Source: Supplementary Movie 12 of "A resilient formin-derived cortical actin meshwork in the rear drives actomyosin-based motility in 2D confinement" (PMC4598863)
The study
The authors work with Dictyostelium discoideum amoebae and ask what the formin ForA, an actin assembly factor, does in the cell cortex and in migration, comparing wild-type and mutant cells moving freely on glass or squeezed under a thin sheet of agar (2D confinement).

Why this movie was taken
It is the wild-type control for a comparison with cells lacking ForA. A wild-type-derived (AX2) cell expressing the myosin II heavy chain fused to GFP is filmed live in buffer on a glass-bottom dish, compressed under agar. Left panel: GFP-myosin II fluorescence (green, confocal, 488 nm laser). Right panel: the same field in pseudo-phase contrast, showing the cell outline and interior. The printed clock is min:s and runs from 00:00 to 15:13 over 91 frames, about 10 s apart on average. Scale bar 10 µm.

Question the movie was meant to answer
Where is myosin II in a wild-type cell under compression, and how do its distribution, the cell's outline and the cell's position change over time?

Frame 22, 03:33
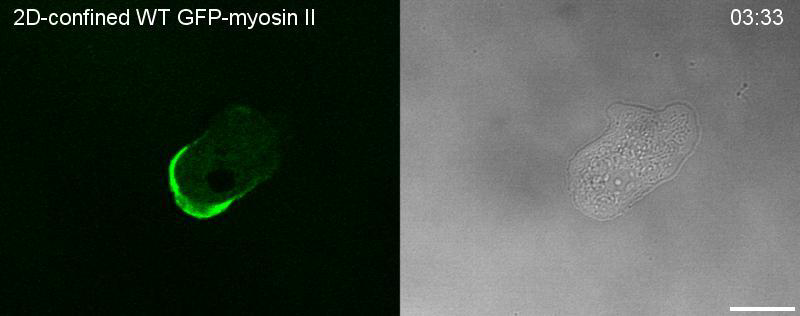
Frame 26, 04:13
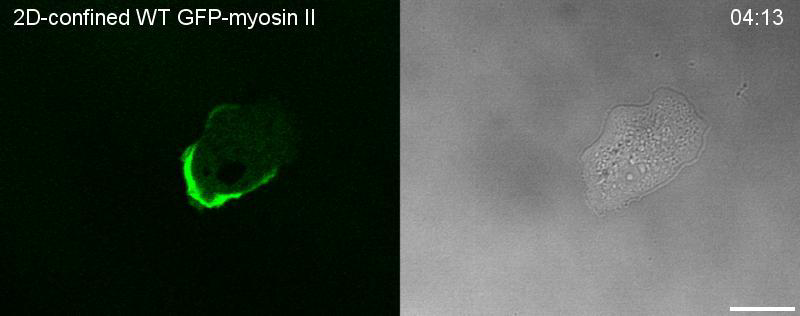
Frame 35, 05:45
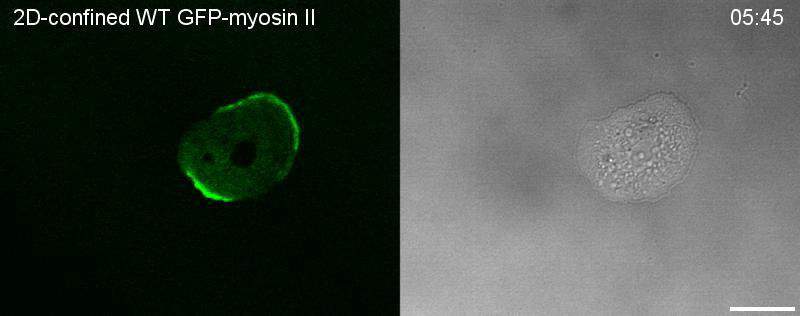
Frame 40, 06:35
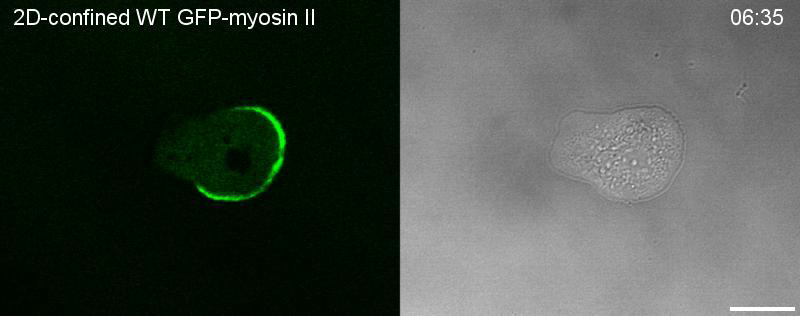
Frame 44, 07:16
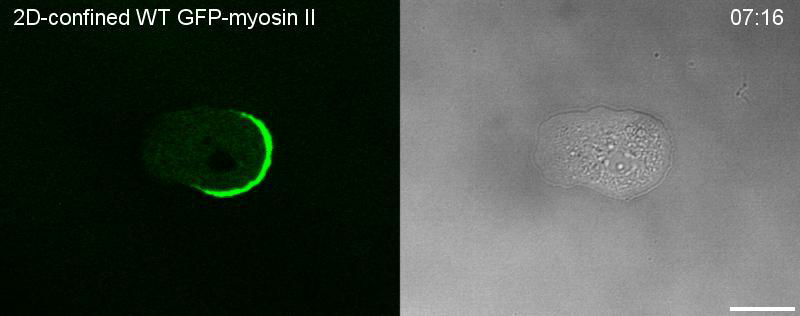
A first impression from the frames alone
The site of the next front can be seen in advance as a weak or missing stretch of myosin beside the band. Seen: before the reversal, the stretch between the rear band and the stalled lobe's cap carries only a faint trace from 03:33, well before it bulges from 05:04 and becomes the front by 06:35. Later fronts also grow next to a weakened or shortened band end (08:07-09:18, 10:59-12:41), and a lasting notch marks this place before the turn at 14:12. Known: low cortical tension favours protrusion. Inference: local myosin depletion may have predictive value for direction tens of seconds ahead. Not every bare stretch is used: one bare flank regained a rim at 06:05-06:25, and the soft bulge at 00:50 was repaired.

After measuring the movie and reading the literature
Bare cell edge permits, but barely predicts, fronts
In two squeezed amoebae, edge low in myosin was more likely to push out next, but only 12 of 20 automatically found protrusion onsets were bare 30 seconds ahead, many bare stretches went unused, and overall myosin followed the edge's movement rather than announcing it.

A Dictyostelium cell squeezed under agar wears a band of myosin II around its retracting rear. The first reader proposed that a weak stretch beside that band shows where the next front will be. The tests that would prove this, many cells, a front marker and local removal of myosin, cannot be done here, and several that can went against it.

Myosin follows motion. In both GFP-myosin cells the anticorrelation between edge velocity and myosin peaks 10-20 s after the edge moves. When the same piece of edge is followed, the wild type still lags, while the forA- asymmetry interval includes zero. Once nearness to moving edge and concavity are allowed for, low myosin has no clear effect in the wild type (interval -0.51 to 1.89) but keeps one in the forA- cell (0.41 to 1.20). Eleven of 23 weak static arcs did not advance within about a minute.

What survives is an association. The earliest part of 5 of 7 onset clusters in the wild type and 7 of 13 in the forA- cell was bare 30 s before; onset sectors were bare 47% and 43% of the time against 14% and 19% for other static or retracting sectors.

The single reversal is mixed. The middle of the gap (190-205 degrees) was bare from frame 25 and moved out from frames 29-30, about 40 s later. But the other half of the new front lay under bright band until frame 31, and at 175-190 degrees it crept outward before its myosin fell. The band was then lost from its end outward. Three other gaps at that time stayed unused. Scored automatically, the first sectors of this event were not bare (3.6 times cytoplasm). Later turns differ too: one flank was bare 40-50 s ahead, another cleared only as it started.

The best reading is permissive cortex plus memory: edge that recently advanced is bare, edge that recently retracted is rimmed, and fronts tend to start where the rim is absent. The association and timing are seen, in two cells; cause is not tested. Lack of myosin is not sufficient, since the paper's myosin-null cells under agar make no protrusions at all.

Rear myosin as a suppressor and roughly two-minute memory of pseudopods is published. The source paper makes the parallel claim for active ForA and says of this movie only that myosin is enriched at the rear. Published front blebs under agarose follow myosin accumulation, the opposite sign. What is left as new is a small timing description.

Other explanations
1) Local myosin loss marks or triggers the next front (the reader's view). For: 12 of 20 onset clusters bare 30 s ahead; bare seed at 190-205 deg; independent value in forA-. Against: 8 of 20 not bare; 11 of 23 weak arcs unused; wild-type independent effect not separable from zero; myosin lags overall. The paper's myosin-null cells under agar are round with no protrusions (Fig. 6d,e), so lack of myosin everywhere is not sufficient; that is loss of global pressure and polarity, not a local test. About 15%.
2) A front signal (Ras, PIP3, Rap1, actin) comes first and clears myosin. For: 175-190 deg moved before its myosin fell; published Rap1 action. Against: at 190-205 deg bareness came first. No front marker in these movies, so it cannot be tested; compatible with the best explanation.
3) Geometry chooses the site. For: concavity predicts independently in both cells (intervals 0.24-1.17 and 0.35-1.78); published bleb-site model (abstract only). Against: nearness to moving edge also predicts, and concavity and front position are not independent. About 10%.
4) Artefact: thin or out-of-focus lobes look dim, contours err at a few frames in both movies, samples are autocorrelated. May inflate the zero-lag relation but should not by itself put the peak at a positive lag; gaps are visible by eye. About 5%.

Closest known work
Nearest opened: PMC7877599 (passages): Dictyostelium rear myosin filaments as a roughly 2-min memory of past pseudopods that suppresses rear pseudopods, with Rap1-GTP depolymerising myosin toward the front. Same logic. Left as new: only the per-gap and timing description in two confined cells.
PMC4598863 (source; opened): same claim for active ForA, which withdraws where a protrusion forms; different marker, unconfined cells.
PMC7725310 (opened, passages): rear and side myosin inhibits pseudopod starts, includes cells under agar; no local GFP-myosin timing in the passages read.
PMC9037949 (opened, passages): under agarose, cortex gaps precede bleb nucleation, but myosin accumulates before rupture, opposite in sign to the reader's reading; front blebs, seconds scale.
PMC5532237 (abstract only): cell geometry predicts bleb sites.
PMC8595366 (abstract only): neutrophil rear myosin II limits reorientation.

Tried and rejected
A texture mask for the main movie leaked at frames 54-58 and was replaced by polar contour tracking, which still errs locally at a few frames (20-22, 49, 56); a 3-frame median was applied. The forA- contours have spurs near frames 31 and 37 and its rear blebs are not separated, so some of its 13 onset clusters may be blebs or contour noise. Prediction from all perimeter points was rejected as circular; only static edge was used. Sector counts (53 and 44) are not independent, so onset clusters are counted instead; several clusters are a single sector and one joins two adjoining bulges. Missing tests that cannot be run: blind scoring over many cells, a front marker, local myosin perturbation. No p-values are given.

